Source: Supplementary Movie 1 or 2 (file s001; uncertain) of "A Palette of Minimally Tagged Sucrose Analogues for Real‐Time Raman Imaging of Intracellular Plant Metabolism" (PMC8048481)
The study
The authors make sucrose analogues carrying very small vibrational tags and test whether an alkyne-tagged one (compound 6) can be used to follow sucrose in living plant cells by stimulated Raman scattering (SRS) microscopy.

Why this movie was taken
It belongs to a competition experiment in live tobacco BY2 cells. Movie 1 shows cells co-incubated with native sucrose and compound 6; Movie 2 shows cells with compound 6 alone. It is a single-panel SRS time-lapse at 2,116 cm-1, the alkyne peak of compound 6, in a spectral region with little background from cell components. The display appears to be pseudo-coloured, with brighter blue taken to mean more signal at this wavenumber. Compound 6 is in the medium around the cells. There are 21 frames; the caption gives 10 frames per second, probably playback speed. No clock or scale bar is visible in the supplied frames.

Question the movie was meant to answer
Does the alkyne signal inside the cells change over time, and if so in which cells and where within them?

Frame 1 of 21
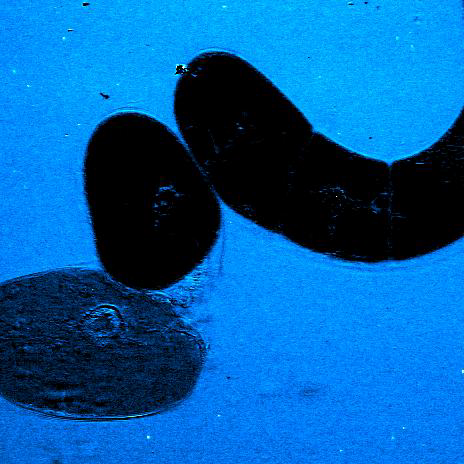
These are tobacco BY2 suspension cells: one short file of cells still joined by cross walls, and two cells not joined to it, the upper of which lies against the file's end cell. In such cells a porous wall lets small sugars reach the plasma membrane, which is the real barrier. Inside, a thin layer of cytoplasm and strands holding the nucleus surround a large vacuole, where sugar can be stored. Plant cells generally import sucrose through proton-coupled carriers, or split it with wall invertase and import the hexoses; endocytosis can add some. The experiment asks whether compound 6 gets inside, and perhaps whether native sucrose competes with it.

At this point most cells exclude the probe: the medium is rich in alkyne signal, while the file and the upper separate cell are almost empty up to their edges. Their faint perinuclear specks and strands may be early probe in the cytoplasm, but could equally be residual background or scattering.

The lower cell differs. It already holds diffuse signal throughout, at about a quarter of the medium's displayed brightness, around a distinct, ring-outlined nucleus, with no clear dark vacuole. Its membranes have probably become leaky, perhaps because it is damaged or dying, although faster uptake in a living cell, or out-of-focus medium, cannot be ruled out from one frame.

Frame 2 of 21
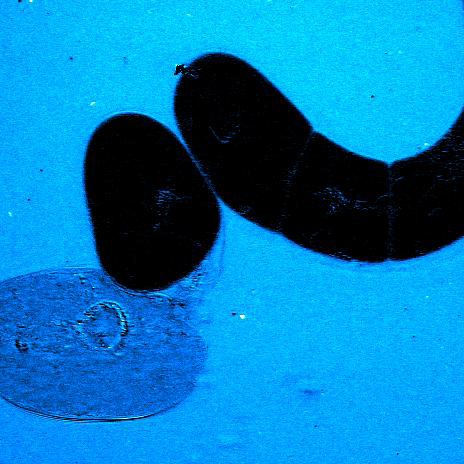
The lower cell is coming toward equilibrium with the medium: compound 6 has risen sharply throughout it, from about a quarter to about two thirds of the displayed brightness outside. The medium itself brightened by roughly a third, so some of the gain may be laser power or detection, but the cell gained about threefold. Signal fills its interior almost evenly, with no vacuole-shaped gap and a nuclear interior about as bright as its surroundings. This supports leaky plasma membrane and tonoplast, with the sugar diffusing down its gradient; carrier uptake in a healthy cell would probably be slower and respect compartments. The nuclear outline is about a quarter wider. The cell's wall stayed equally sharp, so a large focus shift is unlikely and osmotic swelling is a good candidate, although the nucleus could also have moved within the cell.

The neighbours share the same medium yet stay dark, so their membranes still hold the probe out. Their faint perinuclear patches have changed shape, perhaps as organelles move, without clear accumulation. The file's cross walls are no clear guide to probe seeping into the wall: one looks slightly plainer, the other hardly changes.

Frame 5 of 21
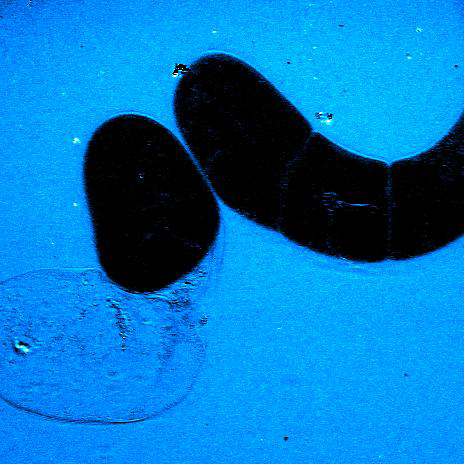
The lower cell has filled with compound 6 until inside nearly matches outside, at about nine tenths or more of the medium beside it. Its signal climbed in steps that shrank as the difference closed, with little left to gain by now, and levelled off without rising above the medium. The medium did not brighten meanwhile, so this is real entry. A plateau without overshoot is what passive diffusion through failed membranes predicts; proton-driven carriers could concentrate sugar, though equal levels alone do not exclude facilitated uptake. The wall keeps its outline, as a stiff, porous shell would without an intact membrane inside it.

The granular ring around the nucleus widened further at frame 3 and opened on one side before breaking up, leaving mainly one arc. That order suggests a nucleus that swells and then loses its surround of organelles or its envelope. The cell's wall has lost some sharpness by frame 5, so drift out of focus probably adds to the loss.

The neighbours still exclude the probe from their large vacuoles. In the file's middle cell, a thin strand now runs from the perinuclear patch toward the cross wall, and strands in the separate cell have rearranged, suggesting living, streaming cytoplasm. Whether these strands carry probe or only scatter light remains unclear.

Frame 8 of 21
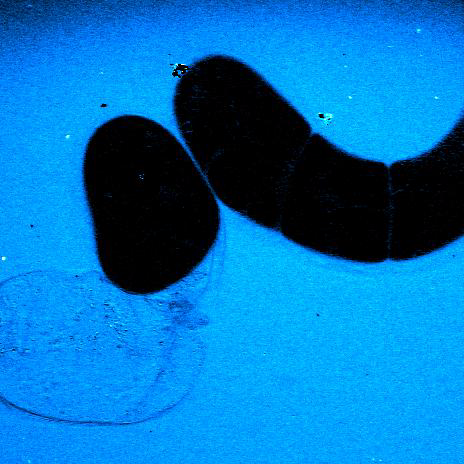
The lower cell has stopped gaining compound 6: its interior stays close to the neighbouring medium and does not rise above it. With no gradient left, passive exchange would give no further net entry, and nothing suggests active concentration.

Its contents keep losing order. The remaining granular arc loosens into scattered specks, and a compact body farther inside fades. A curved boundary set in from the wall meanwhile becomes clearer, possibly collapsed cytoplasm or membrane pulled away from it, or a wall fold. Signal is similar on both sides, so it is not holding the probe back. Breakdown of a dead cell fits, but focus has probably shifted, since bright cell rims also fade, and could account for part of this.

The neighbours still exclude the probe. The middle cell's perinuclear patch and bright strand have faded, leaving a faint line. That shows no lasting accumulation there and fits strands moving or leaving focus; any slow carrier uptake remains below what this display reveals.

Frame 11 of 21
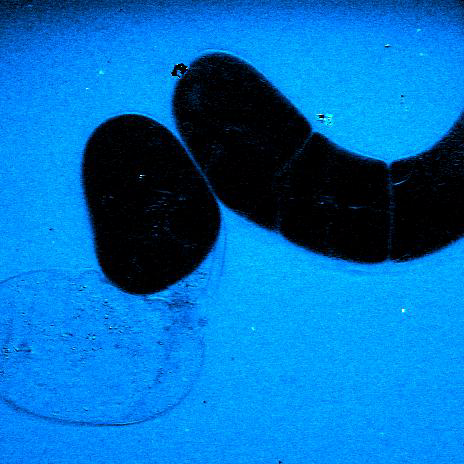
The living cells still keep compound 6 out while their cytoplasm keeps rearranging. In the file's middle cell, the strand leading toward the cross wall returns, sharpens and then weakens, so its earlier fading was not a lasting loss. In the end cell, a bright speck appears, shifts and disappears within a few frames, as a streaming organelle might, and a faint patch shows near its free tip. A short curved strand also appears beside the cross wall in the third cell, and fine strands come up around the separate cell's centre. Streaming, which is driven by myosin on actin in plant cells, is probably responsible. However, cell rims and cross walls sharpen at frame 10, when many of these features are strongest, so refocusing contributes, and they may be scattering rather than probe. The vacuoles remain dark, without the steady rise that storage would give.

The lower cell stays level with the medium, as expected once the gradient is gone. The compact body inside it, which had almost faded, is back at frames 9 and 10 and then breaks into fragments. It had therefore only moved or left focus before, and loose debris drifting in a dead cell would behave this way. The darker clump beside its neighbour shifts and loosens, and the inner curved boundary becomes patchier, although focus could cause some of that.

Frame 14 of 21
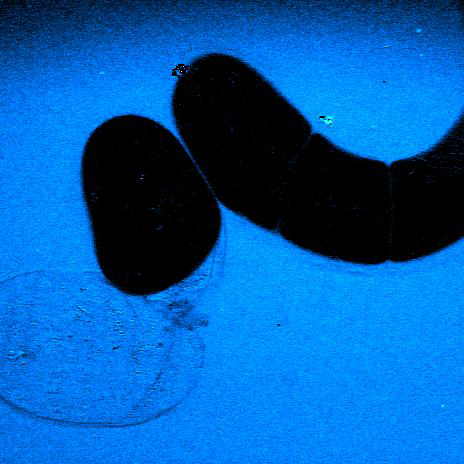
The intact cells still show no store of compound 6, and even the faint signal in their cytoplasm is lost rather than gained. The middle cell's strand toward the cross wall breaks into traces, the third cell's curved strand goes, and the separate cell's central strands thin to a few specks. Streaming could carry strands away, but near-simultaneous fading in several cells points more to a focus change. One speck in the separate cell dims and returns in the same place, so it is not clearly a travelling organelle. Vacuoles stay dark, although weak uptake could fall below the display threshold.

The dead-looking cell dims slightly along with the medium, so the two remain matched. This is probably optical, since the loss is strongest at the field's edge, and it does not indicate sugar consumption. Beside its neighbour, the clump becomes darker and more compact, and the inner folds change course. Collapsed cytoplasm could gather this way, its solids leaving less room for probe, though scattering or refocusing could also darken it.

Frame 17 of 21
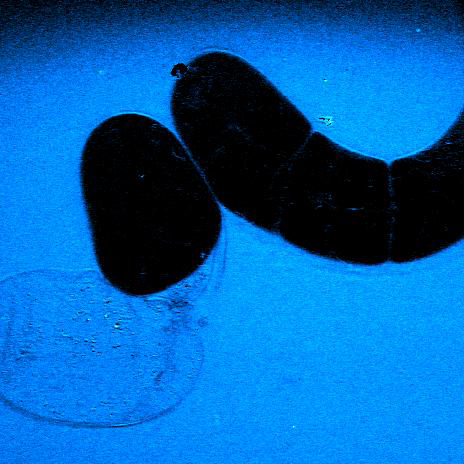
The intact cells still keep compound 6 out of their vacuoles, and their faint cytoplasmic signal comes and goes without building up. At frame 15 the separate cell shows a granular patch where its perinuclear patch lay at the start, while the strands and specks of the end cell vanish and the cross walls blur. One frame later the patch is gone and the rims are sharp. The focal plane therefore probably jumped through the nuclear region for a single frame, rather than probe or organelles gathering and dispersing. The fixed speck, absent at frame 15, flares with the sharp rims and then dims, which fits the same explanation, as does a patch near the end cell's free tip that is brightest at frame 16. By frames 16 and 17 a thin curved thread lies at the separate cell's edge facing the file, and small specks sit near its lower edge; they may be cortical cytoplasm. The middle cell's strand toward the cross wall returns along much the same course and stays visible, so the loss I described at frame 14 was temporary. A persistent cytoplasmic strand fits, but whether it contains probe is still unclear.

The dead-looking cell remains level with the medium. The dark clump beside its neighbour breaks into looser, paler pieces, and the inner folds become patchier, so the compaction seen earlier did not last. Drifting remnants of cytoplasm would explain this, although the same refocusing probably contributes.

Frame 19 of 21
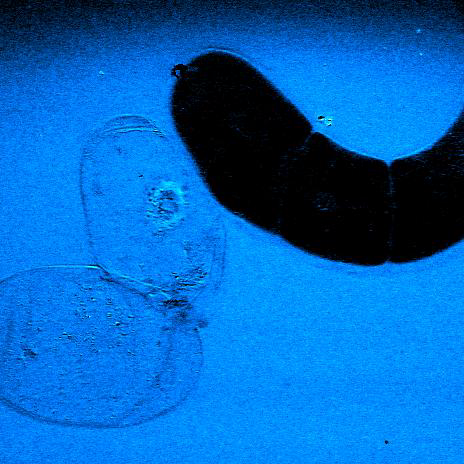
The separate cell has abruptly lost the barrier that kept compound 6 out. Its interior was dark at frame 17, reached about a fifth of the medium's displayed brightness one frame later, and now matches the medium without exceeding it. Because the probe fills the former vacuole space too, plasma membrane and tonoplast have probably both failed, letting it diffuse in. Carrier uptake would hardly switch on so suddenly and then fill every compartment. The ending matches the lower cell's but took two frames, which strengthens the leak explanation.

At frame 18 the interior signal was about one and a half times stronger toward the end away from the lower cell, so entry may have been faster there, unless the scan reached that end later. The dark interior had also drawn back from the wall, most clearly at both ends, leaving a brighter crescent inside the far end. A curved fold now lies along that crescent's inner border. The protoplast probably pulled inward as turgor was lost, while the stiff wall kept its shape. A granular ring, probably around the nucleus and in the place of the earlier perinuclear patch, now stands out; its bright rim may be scattering rather than bound probe.

The trigger is unknown; laser damage or prior stress are possible. The file shares the medium yet stays dark, so its cells still exclude the probe.

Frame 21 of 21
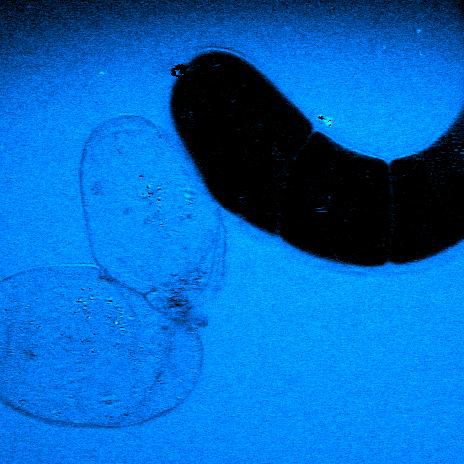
The separate cell has reached the same end state as the lower one: compound 6 stays level with the medium throughout it, with no further net gain and no concentration. Its nuclear region then comes apart quickly. The granular ring spreads a little wider and becomes a loose cluster one frame later, and only scattered specks remain by the last. The lower cell's ring also widened before it broke up, so loss of internal order, perhaps with nuclear swelling, probably follows membrane failure. Bright rims fade in both cells, so refocusing contributes. The fold inside the far end is fainter at frame 20 and almost gone by the last frame; the collapsed protoplast may be loosening or leaving focus.

The file's cells still exclude the probe. The middle cell's perinuclear patch shrinks to short traces, without accumulation.

Overall, the clear rises occurred in two cells at different times and filled each whole, which fits leakage better than transport. Slow uptake in intact cells may lie below the display threshold, so this movie alone cannot show whether sucrose competes.

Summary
In tobacco BY2 cells, the wall lets small sugars through, while plasma membrane and tonoplast control entry to cytoplasm and vacuole. Compound 6 surrounded five visible cells throughout. No clock is visible, so times are frame numbers.

The lower cell already held about a quarter of the medium's displayed brightness at frame 1, reached about two thirds at frame 2 and nearly matched the medium by about frame 5, then stayed level to frame 21. The separate cell above it stayed dark through frame 17, reached about a fifth at frame 18 and matched the medium at frame 19, while its protoplast appeared to draw back from the wall. Both filled throughout, including nuclear and vacuolar space, without clearly exceeding the medium, and their nuclear rings widened and then lost order. Failed membranes and passive diffusion probably explain this.

The file's three cells kept dark vacuoles to the end. Their faint strands and perinuclear patches came and went, consistent with streaming cytoplasm, although refocusing contributed, most plainly around frames 15 and 16, and these features may be scattering rather than probe.

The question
The movie answers partly. Alkyne signal clearly rises in two cells: the lower one (frames 1, 2 and 5) and the separate one (frames 17 to 19). In each it spreads through the whole interior, with no lasting enrichment in an organelle or vacuole. The file's cells show no sustained rise through frame 21.

The whole-cell filling fits leakage better than regulated sucrose uptake, but no viability marker confirms death. A review describes this line of work as real-time imaging of sucrose uptake [PMC8496067], so the authors may read filling as uptake. In the paper's other movie, the cells stay dark in all 13 frames with no sustained rise. That shows that dark cells are not special to this recording, but neither file carries a treatment label. If this one is compound 6 alone, the contrast could be read as competition; two sudden fillings beside three dark cells in the same medium are weak evidence for it. Slow uptake in the dark cells may fall below the display threshold, so I cannot say whether native sucrose competes.

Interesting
1. The second cell to fill touches the first, while the file, which also borders the second, stays dark. Damage signals from a dying neighbour could contribute, but so could chance or laser exposure. At frame 18 the probe was stronger toward the end away from the dying neighbour, so entry does not appear to start at the contact, although scan order could bias this. My confidence in a link is low. Killing one cell by laser and comparing touching with distant neighbours, plus unilluminated controls, would test it.

2. The separate cell filled within about two frames, with plasma membrane and tonoplast apparently failing nearly together. In lace plant programmed cell death the tonoplast ruptures about 20 minutes before the plasma membrane collapses [PMC3466136]; no such order is resolved here, and the frame interval is unknown. I am fairly sure that it took two frames, but not of the order. Faster imaging with tonoplast and plasma membrane markers and propidium iodide would resolve it.

3. In both cells, nuclear rings widened and then broke into an arc or specks (widening at frames 1 to 3, mainly an arc by 5 and specks by 8; frames 19 to 21). Lace plant nuclei shrink after tonoplast rupture [PMC3466136], so widening points to osmotic swelling after sudden leakage instead. Confidence is moderate for the lower cell, whose wall stayed sharp at first, and low for the other, because focus shifted. A nuclear-envelope marker and z-stacks would test it.

